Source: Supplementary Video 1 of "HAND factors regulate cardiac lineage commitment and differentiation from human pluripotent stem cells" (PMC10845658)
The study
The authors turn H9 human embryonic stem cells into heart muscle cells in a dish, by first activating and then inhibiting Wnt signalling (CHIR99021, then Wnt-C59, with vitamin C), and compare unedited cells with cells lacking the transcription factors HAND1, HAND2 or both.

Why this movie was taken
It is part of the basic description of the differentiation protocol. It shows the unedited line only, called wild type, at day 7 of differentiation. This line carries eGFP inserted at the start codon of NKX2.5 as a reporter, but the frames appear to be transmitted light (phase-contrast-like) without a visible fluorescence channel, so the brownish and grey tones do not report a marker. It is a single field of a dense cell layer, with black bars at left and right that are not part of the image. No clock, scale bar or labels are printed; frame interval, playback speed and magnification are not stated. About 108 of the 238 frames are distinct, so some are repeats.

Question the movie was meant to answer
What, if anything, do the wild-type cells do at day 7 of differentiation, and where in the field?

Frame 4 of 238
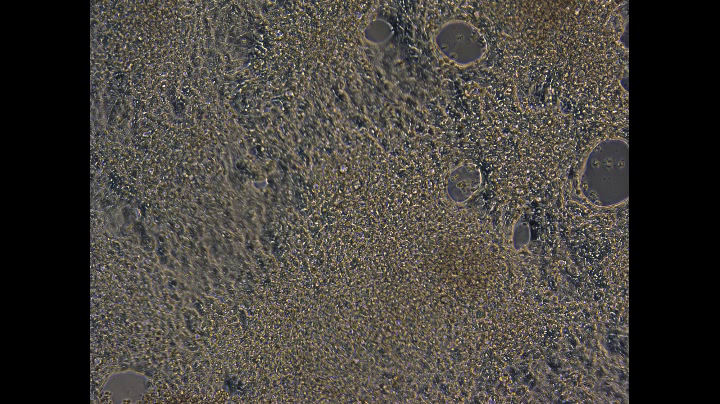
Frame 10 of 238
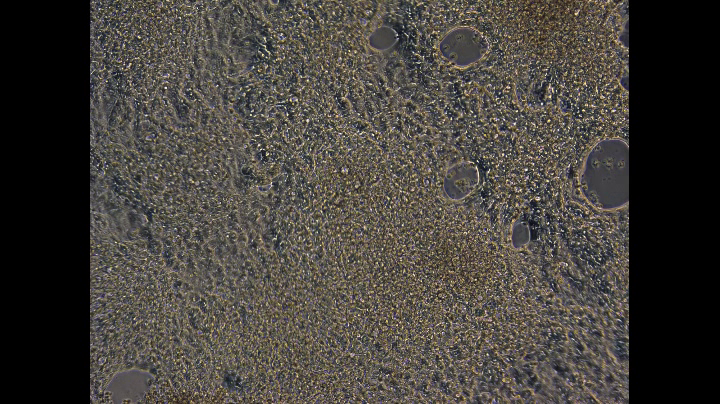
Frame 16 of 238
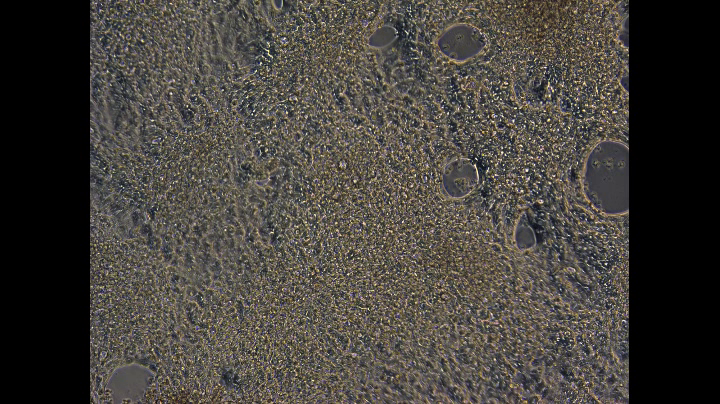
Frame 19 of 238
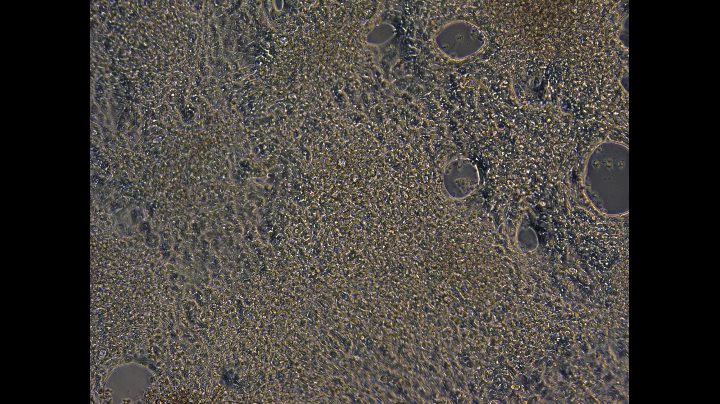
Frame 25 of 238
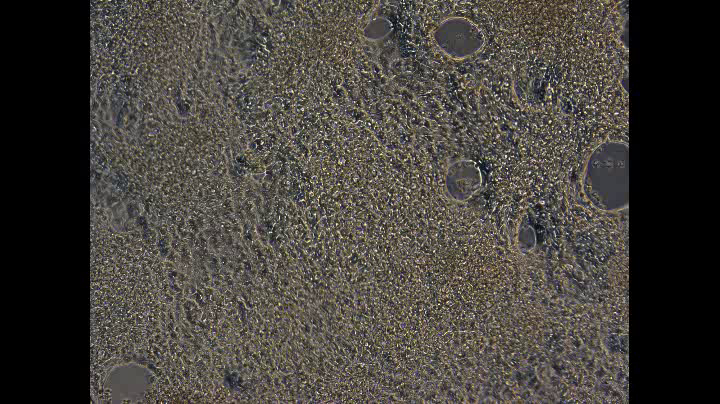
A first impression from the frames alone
A contraction band crosses the sheet so slowly that the next one enters before it leaves. The tissue does not shorten as one unit. Crowding begins beyond the small gap, then reaches the dense patch, the centre, the upper gaps and the slit, and last the upper left, and this order holds in every beat. Opposite states coexist in single images: at frames 25, 76, 103, 162 and 208 the left half is crowded while the dense patch is pale. In mature coupled heart muscle, a field this small would normally be excited almost at once. Such a short mechanical wavelength therefore suggests very slow conduction (inference). Possible causes are sparse gap junctions, few sodium channels, a sheet diluted by non-muscle cells, or graded phase delay between locally paced cells. The background does not mention a wave.

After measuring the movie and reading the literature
One contraction wave fills the newly beating sheet
In one dish of human heart cells that had only just begun to beat, contraction crossed the field of view as a wave so short that, in all nine complete beats, the next one entered one corner before the last had reached the opposite corner.

This movie shows one field of one human heart-cell culture on the first day of beating. It has no clock, scale, voltage or calcium signal, so how the wave arises and how fast it runs in real units cannot be tested here. What can be tested is its pattern.

Tracking tissue texture gives local crowding through time. Crowding advances from the lower right corner past the small gap, dense patch and centre to the upper left. After allowing for dropped pictures, this order holds in 9 of 9 complete beats, and in all nine the far upper left begins to shorten (11.4-11.9 captured frames) after the corner has begun its next beat (9.3-9.6). The field holds 1.17 cycles; the wavelength, roughly 415-445 pixels, is less than the image width. Opposite states coexist, but not quite where the first reader put them: in 3 of its 5 frames the stretched region is the centre, not the dense patch.

The apparent speeding and slowing of the beat is false. Phase steps are either 0.107 cycle or double that, with one larger. Pictures were lost; the true rhythm is steady.

Could the lag be mechanical? A sheet that barely shortens overall must stretch one part as another contracts, and contraction order can differ from excitation order (PMC7511828). One measure I first relied on, the standing-wave index, proved insufficient once uneven contraction was simulated. Index, cycle count and planarity together do discriminate: simulated delays up to 0.8 cycle reproduced the data in 0 of 900 runs, 1.4 cycles in 74 of 180. This model is idealised. Smoothed brightness, tried as a second measure, showed no consistent order.

A slowly conducted activation wave is therefore the best explanation, by inference. Assumed timing and field size would put it near 0.3-0.9 mm/s. The nearest paper opened reports 35 mm/s at day 18 and 120 mm/s at day 28 in human monolayers (PMC5339708), so slowness is expected in kind though not in size. Phase waves among self-paced cells, or a re-entrant source out of view, remain open. Gap junctions, sodium channels and non-muscle dilution are untested.

The source paper says only that cells started to beat; Figures 1-4 and 6 and the readable supplements show no propagation. Waves at beating onset are known in mouse (PMC5059139). What remains new is this short-wavelength train on the first beating day, seen once.

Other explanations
1. Phase waves among self-paced, weakly coupled cells (about 0.15). For: near-continuous cycling, smooth phase. Against: nothing decisive; the very regular rhythm and single direction fit either. Needs pacing or local block.
2. Purely mechanical lag with near-simultaneous activation (about 0.05). For: field-mean strain is 13% of local strain, so stretch and shortening must balance, and PMC7511828 shows contraction order can differ from excitation order. A first heterogeneous simulation went partly against me: standing index alone does not discriminate, since short true spans gave values as low as 0.05. Judged jointly on index <0.1, 1.05-1.35 cycles and plane R2 >0.9, spans of 0-0.8 cycle matched in 0 of 900 runs, 1.0 in 1 of 180, 1.2 in 7 of 180, 1.4 in 74 of 180. The model is idealised (mean removal, invented heterogeneity).
3. Re-entry out of view, as the source rather than the speed (about 0.2, overlaps the best explanation). For: steady train. Against: no rotor found in view; inferred rate is below the 2-4 Hz of hiPSC-CM re-entrant rings (PMC7070090). A focal source is equally possible.
4. Aliasing or rolling shutter (about 0.05). Against: blur rises with speed, equal to an exposure of about 0.6 picture interval; a row-wise shutter cannot give the horizontal gradient. The blur does not strictly exclude aliasing, which would change speed but not the wavelength.
5. Drift or focus: rejected, cyclic strain locked over the field (weak only at the low-left and extreme upper-left corners).

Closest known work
All opened in passages, not in full.
NEAREST: PMC5339708: hESC-CM monolayers on electrode arrays, 35 mm/s at day 18 to 120 mm/s at day 28. Same: immature 2D conduction is slow and speeds up. Differs: electrical, from about two weeks on. Left as new: an ordered mechanical wave train with a wavelength shorter than the field on the first beating day, in one field.
PMC5059139: day 7-8 mouse ESC embryoid bodies and earliest mouse crescent carry propagating calcium transients. Same: waves at onset of beating. Differs: mouse, calcium, called fast.
PMC7511828: phase-contrast motion vectors with electrode arrays in hiPSC-CM sheets; contraction order can depart from excitation order. Same method; differs: movement described as synchronous.
PMC7070090: re-entrant waves in hiPSC-CM rings, about 2 cm/s.
PMC7210299: wavefront stability in re-plated hiPSC-CM, mapped later.
PMC5715694: embryonic heart, 0.5-1.3 cm/s outflow tract, 0.9 cm/s early ventricle.

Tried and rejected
Beat-rate change as biology: rejected; quantised steps, simultaneous in both halves (r 0.94 at zero lag). Lag scaling with rate (1.03-1.06 cycles while apparent rate ran 0.110-0.180): explained by the same dropped pictures. Standing index alone as proof of travel: rejected after; replaced by the joint test. The first simulation without heterogeneity was too kind. Smoothed brightness as independent crowding measure: no consistent order, so the result rests on tracked strain. Rotor: singularity scan printed none. Source from front curvature: plane and cone fit equally, only a centre on the far side fitted, so not located. Scale from texture (8-12 px peaks): too ambiguous. The claim that the dense patch is pale at frames 103, 162 and 208: not borne out.

